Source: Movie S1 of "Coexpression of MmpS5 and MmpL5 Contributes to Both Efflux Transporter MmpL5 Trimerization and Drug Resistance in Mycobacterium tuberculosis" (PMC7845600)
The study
The authors tag MmpL5, an inner membrane transporter of Mycobacterium tuberculosis, with GFP and image it in live Mycobacterium bovis BCG, to test what the membrane fusion protein MmpS5, encoded in the same operon, does for it.

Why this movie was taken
It is one of a set comparing MmpL5-GFP in different genetic backgrounds; this one is the background with MmpS5. The strain is NNB001, a BCG strain lacking its own mmpS5, mmpL5 and the neighbouring regulator gene BCG_0727, complemented with an integrated plasmid expressing M. tuberculosis MmpS5 and MmpL5-GFP from the hsp60 promoter. Imaging is by TIRF microscopy, on cells attached to a poly-L-lysine-coated coverslip. Single greyscale panel; the bright signal is GFP fluorescence, reporting MmpL5-GFP at the inner membrane. Recorded at 30 frames per second (33 ms per frame); 200 frames, so about 6.6 s if every recorded frame is kept. No clock is printed. Scale bar 1 µm.

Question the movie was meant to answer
How does the MmpL5-GFP signal behave over time in the inner membrane when MmpS5 is present?

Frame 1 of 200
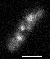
MmpL5 is an RND-family transporter in the mycobacterial inner membrane. In other work it exports siderophores and drugs such as bedaquiline and clofazimine, powered by the proton gradient. MmpS5 is anchored in the same membrane by one helix that packs against MmpL5, and cryo-EM shows the two as a 3:3 complex (PMC12501195). Here both come from the hsp60 promoter in a BCG strain without its own copies, so all MmpL5 comes from the plasmid, at levels that may not be native. TIRF mainly excites the membrane facing the coverslip, and the movie asks whether MmpL5-GFP complexes diffuse, stay put or turn over when MmpS5 is present.

At the start, MmpL5-GFP is unevenly distributed along a bacillus about 2.5 µm long (possibly two joined cells). It is concentrated in three main patches along the middle stretch of the rod, with a weaker one beside them, while dimmer signal extends toward both ends. The two compact patches are about 0.2 µm across, which is the diffraction limit, so the number of transporters in each, from one trimer to several, is unresolved. The dim signal could be dispersed or moving transporters, or membrane farther from the glass. One frame cannot show whether the patches are stable; the fine grain within them is mostly photon noise.

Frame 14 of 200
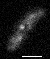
Over about 0.4 s, MmpL5-GFP holds its sites at and beyond mid-cell, while the large patch in one half of the cell abruptly breaks down. The mid-cell focus stands above the membrane around it in every frame, within about 0.1 µm of where it began, and so does the compact patch on the other side of mid-cell. Their frame-to-frame flicker has little memory from one frame to the next, so it is probably photon noise and GFP blinking on a steady group, not transporters coming and going.

The large patch brightens to about frame 7, weakens, then falls sharply between frames 13 and 14, leaving diffuse signal that extends toward its pole. The other sites do not fall with it, so whole-cell bleaching or a focus shift is not enough. One frame is short for emptying it by diffusion: in E. coli, the related transporter AcrB, when not tied to the outer membrane, moves at about 0.035 µm²/s (PMC4768149), or roughly 0.07 µm in 33 ms. Local dispersal after an earlier loosening, loss of several GFPs to bleaching or blinking, or a local change in distance from the glass could each contribute.

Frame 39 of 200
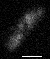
MmpL5-GFP keeps its mid-cell focus and its compact patch on one side, while a concentration re-forms in the half that lost its large patch. The mid-cell focus flickers but stays above its surroundings in every frame from 14 to 39, with its centre within about 0.1 µm, so it has now lasted about 1.3 s. Unanchored AcrB-like diffusion at 0.035 µm²/s would typically carry a complex about 0.4 µm in that time. The group is therefore held there, or replaced as fast as it leaves. Closer membrane contact with the glass could also keep a spot bright.

In the other half, MmpL5 is diffuse from frame 14 to about 26, then collects from about frame 27 into a patch that lies within about 0.15 µm of the earlier, larger one. Its excess over the neighbouring membrane nearly doubles while the cell as a whole dims, so this is a real local gain. Probably mobile transporters are caught there, or a nearby group comes closer to the glass. Whether MmpS5 provides the retention cannot be judged from this strain alone.

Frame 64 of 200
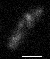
MmpL5-GFP loses its mid-cell focus in this interval, while the patch in one half sharpens. The mid-cell focus stays bright to about frame 44, then falls to under half within about two frames (by frame 46). It leaves weak traces to about frame 57 and almost nothing by 64. It had held one place for about 1.5 s before this quick drop, so a steady small group is a better reading than repeated entry and exit. The drop could be bleaching of a few GFPs, release of the group, or its move out of the evanescent field; the movie cannot separate these.

About 0.5 µm away, the patch that began forming near frame 27 is present in every frame to 64 and becomes compact, about 0.2 µm across. It has lasted about 1.2 s at one place, where unanchored diffusion at 0.035 µm²/s would typically give about 0.4 µm, so its transporters are probably held or continually replaced. In the opposite half, the compact patch weakens, and more of the remaining MmpL5 signal lies nearer that pole. Uneven bleaching or a slight tilt of the cell could contribute to that change. A faint second spot appears near the other pole around frames 62–64.

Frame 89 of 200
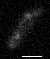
MmpL5-GFP persists best in the compact patch on one side of mid-cell, which is present in every frame from 64 to 89. It has now kept its place since about frame 27, roughly 2.1 s, apart from a slow sideways drift that the whole cell shares. Unanchored diffusion at 0.035 µm²/s would typically carry a complex about 0.5 µm in that time, so the transporters are probably held or continually replaced there. Closer membrane contact with the glass remains possible.

The mid-cell site keeps only a trace to about frame 71 and then none. In the opposite half, MmpL5 behaves more dynamically: the inner site flashes at frames 74–75, becoming the brightest place in the cell, fades by 76, partly returns at 77 and is weak again by 85–87. These swings exceed the noise expected at that brightness and are too brief for a stable cluster. They fit transporters crowding for about 0.1 s, or collective blinking, at a site used earlier. Dimmer signal nearer that pole stays steady throughout. The overall dimming is probably bleaching.

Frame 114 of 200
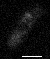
MmpL5-GFP in the compact patch stays put, and a second concentration appears near the pole of the same half. The compact patch is present in every frame from 89 to 114, extending its stay since about frame 27 to roughly 2.9 s. Unanchored diffusion at 0.035 µm²/s would typically give about 0.6 µm in that time, so retention or continual replacement is now better supported. The patch is strong from about 93 to 109, then loses nearly half its excess by about 114, faster than the cell as a whole dims. A few GFPs may have bleached together, or some transporters may have left. Closer membrane contact with the glass remains possible.

The polar spot, about 0.55 µm from the patch, is seen through most of frames 92–110 (about 0.6 s) and has faded by 114. Transporters are probably held there for a shorter time. In the opposite half, the inner site brightens again at about 89–96 and briefly near 109, between spells of broad signal, consistent with repeated short crowding or blinking. No distinct mid-cell focus returns.

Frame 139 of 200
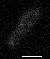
MmpL5-GFP weakens at its longest-lived concentration in this interval, without leaving it entirely. The compact patch is present in every frame to 126, about 3.3 s after it began to form near frame 27. From 127 to 139 its excess over the neighbouring membrane is less than half, and single frames often show no clear focus. The signal averaged over those frames still peaks at the same site, so some transporters probably remain or keep returning. Bleaching or blinking of a small group of GFPs could also explain the loss.

MmpL5 also forms a band from the patch toward mid-cell, reaching about 0.3 µm from it. The band grows from the start of the interval and is most conspicuous at 127–139, when the patch itself is weak. This could be transporters spreading out of the patch, or a separate group that is easier to see as the patch dims.

Toward the opposite pole, MmpL5 keeps a steady accumulation, while the inner site of that half no longer shows a distinct focus. The apparent shifts of the polar signal between single frames are no larger than noise. The continued overall dimming is probably bleaching, which makes weak clusters harder to detect.

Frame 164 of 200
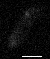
MmpL5-GFP gathers again at the site of the earlier long-lived patch. Signal there is diffuse at frame 139, a focus is visible by 141 and clear by 142–143, and it is seen through most frames to 164, about 0.8 s, with brief weak moments near 144 and 158. Once the slow drift of the whole cell is allowed for, its centre lies within about 0.1 µm of the earlier patch. The same place in the membrane is therefore being reused, whether by transporters recaptured there, a remaining group becoming visible again, or local contact with the glass.

A second focus stands near that pole from about 140 to 152, about 0.5 µm from the first and close to the earlier polar spot. At 153–158 it is seen about 0.2 µm farther in, beside the main focus, and by 159–160 it is gone. This is the clearest sign of movement so far: one mobile group probably shifted inward, since at 0.035 µm²/s about 0.2 µm is a typical step in 0.2–0.3 s. It may then have joined the main focus or bleached; the main focus does not clearly brighten. A different group lighting up remains possible.

Toward the opposite pole, transporters stay in a broad, steady population.

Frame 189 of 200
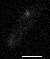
MmpL5-GFP holds its site through the interval. The focus is visible in nearly every frame from 164 to 189 with its centre within about 0.1 µm, and its average excess over the neighbouring membrane does not fall. It has now been favoured since about frame 141 (about 1.6 s), whereas unanchored diffusion at 0.035 µm²/s would typically carry a complex about 0.5 µm.

The one near-disappearance, at frame 177, lasts a single frame: the focus is present at 176 and again at 178. That is too brief to show that transporters left and were replaced. It fits blinking of a small group, photon noise, or a momentary change in distance from the glass, since the whole cell is also slightly dim in that frame. Bleaching alone would not recover.

The polar population in the other half stays broad and steady, with no change beyond noise apart from slow dimming. No focus appears near the pole on the side of the patch, and no focus can be followed travelling between the halves. What holds MmpL5 at the recurring site remains unresolved.

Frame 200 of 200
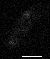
MmpL5-GFP stays concentrated at the recurring site to the end of the movie. The focus is above its surroundings in every frame from 189 to 200, about 0.2 µm across and within about 0.1 µm of its earlier place. Its looser look in frames 198 and 200 is within the frame-to-frame noise, and the last few frames averaged together show the focus as prominent as before. The site has now been favoured since about frame 141 (about 2 s), with only brief weak frames, so local retention or replacement remains the best reading.

The focus has kept nearly the same excess signal over those 2 s, while the cell as a whole lost about 40% of its fluorescence. Replenishment by unbleached MmpL5 could do this, but so could a few GFPs that have happened not to bleach.

Toward the opposite pole, transporters remain a broad population; a brighter grain in the last frame is no more than noise would give.

Overall, with MmpS5 present, MmpL5 forms fixed foci lasting from about half a second to several seconds amid more mobile signal, while the total signal bleaches. Whether MmpS5 causes this needs the strain lacking it.

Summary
MmpL5 is a proton-powered exporter in the inner membrane that forms a 3:3 complex with MmpS5 (PMC12501195). The GFP shows where MmpL5 is, not whether it is exporting or bound to MmpS5.

At 0 s, MmpL5 forms several patches in a rod about 2.5 µm long, with dimmer signal between them. A mid-cell focus holds one place for about 1.5 s, drops sharply near frame 46 and is gone by about 2.3 s (frame 71). In one half, a large patch breaks down at frame 14; from about 0.9 s (frame 27) a compact patch forms and is present in every frame to 4.2 s (126). It is weak from 127 to 139, then clear again at the same site from 4.7 s (141) to the end. In the other half, a compact patch fades over about 2.5 s, flashes briefly (74–75, 89–96), and leaves a broad, steady polar population. A smaller focus near the first half's pole comes and goes (92–110, 140–152) and probably shifts inward about 0.2 µm at 153–158. The total signal falls by about 80%, probably through bleaching. Local retention alongside some mobile transporters fits best; no individual complex could be tracked.

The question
Largely answered for this cell. With MmpS5 present, much of the MmpL5-GFP sits in foci that stay in place for half a second to several seconds, while other signal fluctuates. The whole cell drifts by about 0.15–0.2 µm, and the main focus moves with it, staying within about 0.1 µm of one place from frame 45 to 200. A single group that confined for 5 s would have an apparent diffusion coefficient below about 0.001 µm²/s. For comparison, E. coli AcrB-GFP is about 0.0007 µm²/s when tied to TolC and 0.035 without it (PMC4768149). Frames 14, 46 and 127–139 show losses; 27–126 and 141–200 show the lasting focus; 1, 114 and 200 show the dimming.

In the companion movie without MmpS5, the MmpL5 pattern changes faster. After 0.27 s the pattern keeps 63% of its one-frame similarity, against 91% here; after 0.67 s, 58% against 82%. The companion strain with MmpS5 and the BCG_0727 regulator resembles this one (85% at 0.67 s). This supports MmpS5 helping to hold MmpL5, but it is one cell or joined pair per strain and expression was not matched. The movie does not measure the number of transporters per focus.

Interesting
1. The patch before frame 126 and the focus after 141 mark one reused site, about 0.2 µm across. MmpL5 has no known TolC-like partner, though its coiled-coil tube may dock to an unknown outer-membrane factor (PMC12501195), so the site could be an envelope anchor, a membrane domain, or simply closer contact with the glass. Confidence: high for the same place, low for cause. Test: a second membrane marker, with single-molecule tracking.

2. The halves differ: one keeps a compact focus, while the other loses its own and ends with a broad population near its pole. Old and new poles, or two joined cells, might hold MmpL5 differently; in M. smegmatis the related MmpL3 favours the old pole, while MmpL10 is more evenly spread (PMC10148836). Confidence: low, from one example. Test: label growing poles and septa across many cells.

3. From frame 141 to the end, the recurring focus keeps nearly the same excess signal while the cell loses about 40%. Exchange with unbleached MmpL5 outside the TIRF field could replenish it, or a few GFPs may have escaped bleaching. The near-loss at 177 lasts one frame, so it is more like blinking or noise than exchange. Confidence: low. Test: FRAP, and fixed cells as a blinking control.

